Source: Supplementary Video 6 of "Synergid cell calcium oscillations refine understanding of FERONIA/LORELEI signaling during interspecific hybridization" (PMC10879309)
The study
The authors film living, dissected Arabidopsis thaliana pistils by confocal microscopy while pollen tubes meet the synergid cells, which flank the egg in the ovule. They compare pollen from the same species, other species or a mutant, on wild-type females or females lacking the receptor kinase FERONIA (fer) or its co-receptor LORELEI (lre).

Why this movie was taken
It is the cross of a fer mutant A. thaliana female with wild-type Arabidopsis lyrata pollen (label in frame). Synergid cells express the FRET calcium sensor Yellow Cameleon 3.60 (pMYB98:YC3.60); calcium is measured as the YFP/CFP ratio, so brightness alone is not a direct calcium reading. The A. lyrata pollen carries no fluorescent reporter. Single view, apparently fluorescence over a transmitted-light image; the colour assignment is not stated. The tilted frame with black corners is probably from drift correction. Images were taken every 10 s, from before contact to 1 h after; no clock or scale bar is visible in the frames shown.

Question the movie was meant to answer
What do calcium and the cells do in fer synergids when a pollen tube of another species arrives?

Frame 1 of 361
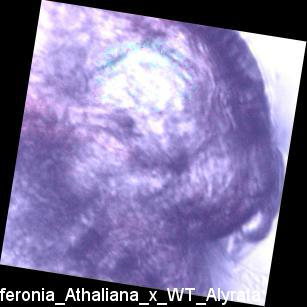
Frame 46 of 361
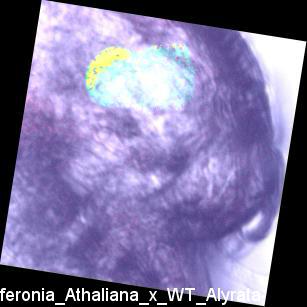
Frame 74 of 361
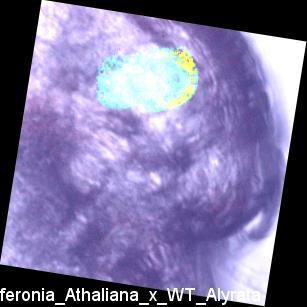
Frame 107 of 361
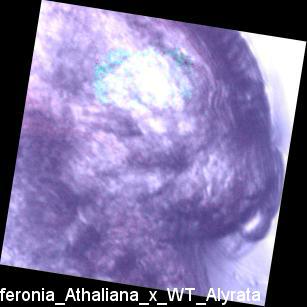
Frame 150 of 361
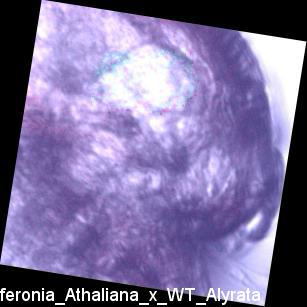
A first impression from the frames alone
Fer synergids probably raise calcium strongly without FERONIA. Frames: the YC3.60 overlay rises from near baseline to a high value at the first shoulder. It then rises across the whole region and peaks at the second shoulder, and all of it reverses by about 14 min. The neighbouring tissue does not change focus at the onsets. Established knowledge: in same-species crosses FERONIA is generally regarded as needed for normal synergid calcium responses to the tube. A large response in fer therefore suggests a FERONIA-independent route, perhaps touch, a cell-wall signal or another receptor engaged by the A. lyrata tube (inference). Contact is not visible and there is no scale bar, so spontaneous activity or damage from dissection remains possible.

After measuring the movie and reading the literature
Slow calcium rise in FERONIA-less synergids, already plotted
In one ovule from a line lacking the receptor FERONIA, the cells that receive the pollen tube showed two slow, reversible rises in calcium ratio within about fourteen minutes, but the authors very probably plot this same recording in their Figure 3A, and the film cannot show that the foreign pollen tube caused the rises.

First, what could not be tested: there is no unpollinated fer ovule, no labelled A. lyrata tube, no genotype for this ovule and no raw YFP or CFP. So the cause of the rise is open, and the evidence is one ovule.

Synergids are the two cells beside the egg that receive the pollen tube, and the receptor FERONIA is thought to be needed for their calcium oscillations. In this fer ovule the ratio overlay clearly rises and falls. The left half climbs from 0.23 to 0.44 of the colour scale by frames 37-53; the right half then climbs from 0.21 to 0.61 at frames 66-76; both are back to or below their starting level by frames 95-105. Short bursts occur at frames 28 and 61. Neighbouring tissue is flat, drift is at most 0.2 px and sharpness is constant, and the overlay is a ratio, not brightness. The stress on the shoulders is partly due to clipping of the centre, and a slight third rise follows at 18-23 min.

It is already in print. The feronia trace in Fig. 3A has the same succession of bursts, hump, plateau and bump at the same minutes. The assignment to left and right cells does not match fully, so I call it very probably the same recording. The text does not discuss these events; it says fer responses are attenuated, which the peak statistics support.

The interpretation holds only in part. Synergids in the fer line can raise calcium strongly at times: a sustained rise occurs in 2 of 4 fer movies, this one and fer x O. pumila. In fer x A. thaliana and fer x myb the ratio starts high and decays, with at most a short flash. A similar event also occurs in lre and a longer one in wild type with A. lyrata pollen, so it is not special to fer. Against a trigger by the tube, Fig. 3A is already raised before the stated contact, and contact was itself defined by cell deformation. Spontaneous or stress activity (about 0.45) is at least as likely as touch or another receptor (about 0.3).

A fast/slow split, with FERONIA needed only for the fast spikes, is attractive because displayed traces were those of median peak prominence. But fer x O. pumila also shows several short spikes, which speaks against a clean split. The ten traces of Supplementary Fig. 2, not available here, and unpollinated fer ovules would decide it.

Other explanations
1. Spontaneous activity or dissection/imaging stress, about 0.45. For: raised ratio before stated contact (Fig. 3A); high, decaying starts in fer x A. thaliana and fer x myb; irregular timing. Against: no unpollinated control, so not shown either. 2. Touch or other FERONIA-independent response to the tube, about 0.3. For: events follow the stated deformation by minutes; the authors discuss mechanical deformation. Against: tube not labelled; authors cite FER as required for touch calcium responses in roots. 3. Residual FER function or a non-mutant ovule, about 0.15. For: ovule genotype not reported beyond the fer-4 line. Against: no wild-type-like spike train in this movie; but fer x O. pumila does show several short spikes, so spiking alone does not settle genotype. 4. Focus, drift, bleaching or display artefact, about 0.05. Against: stable registration and sharpness.

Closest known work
PMC10879309 (source, opened): the same recording is plotted in Fig. 3A. What is left as new is only emphasis: the slow transients are not discussed for fer x A. lyrata. Ngo et al. 2014, as cited there, reported that loss of FER or LRE completely abrogates oscillations; not opened. PMC4143946 (Denninger 2014): tried, not in the open collection. PMC11169409 (opened by keyword): FER/LRE-dependent and -independent polytubey blocks; no synergid calcium in the passages returned. PMC11195479 (opened by keyword): fer-4 plants show an atypical calcium response to extracellular ATP; different tissue and stimulus.

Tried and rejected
Focus, drift, field brightness (rejected). Spliced or duplicated frames in the window (none). Whole-frame colour masks were unreliable on teal or noisy backgrounds; cropped yellow-pixel counts replaced them and do recover visible WT spikes, but colour scaling differs between movies, so amplitudes are not compared across movies. Green-minus-red is not monotonic at yellow, so it was replaced by a colour-scale fit. My first draft claim that fast spikes are lost in fer while slow plateaus remain was narrowed: fer x O. pumila has short events at frames 25-26, 31-32, 96-99, 114-115, 127, 133-134 and 240. Searches found no other paper on calcium in fer synergids; this is a limit of an open-access abstract search.

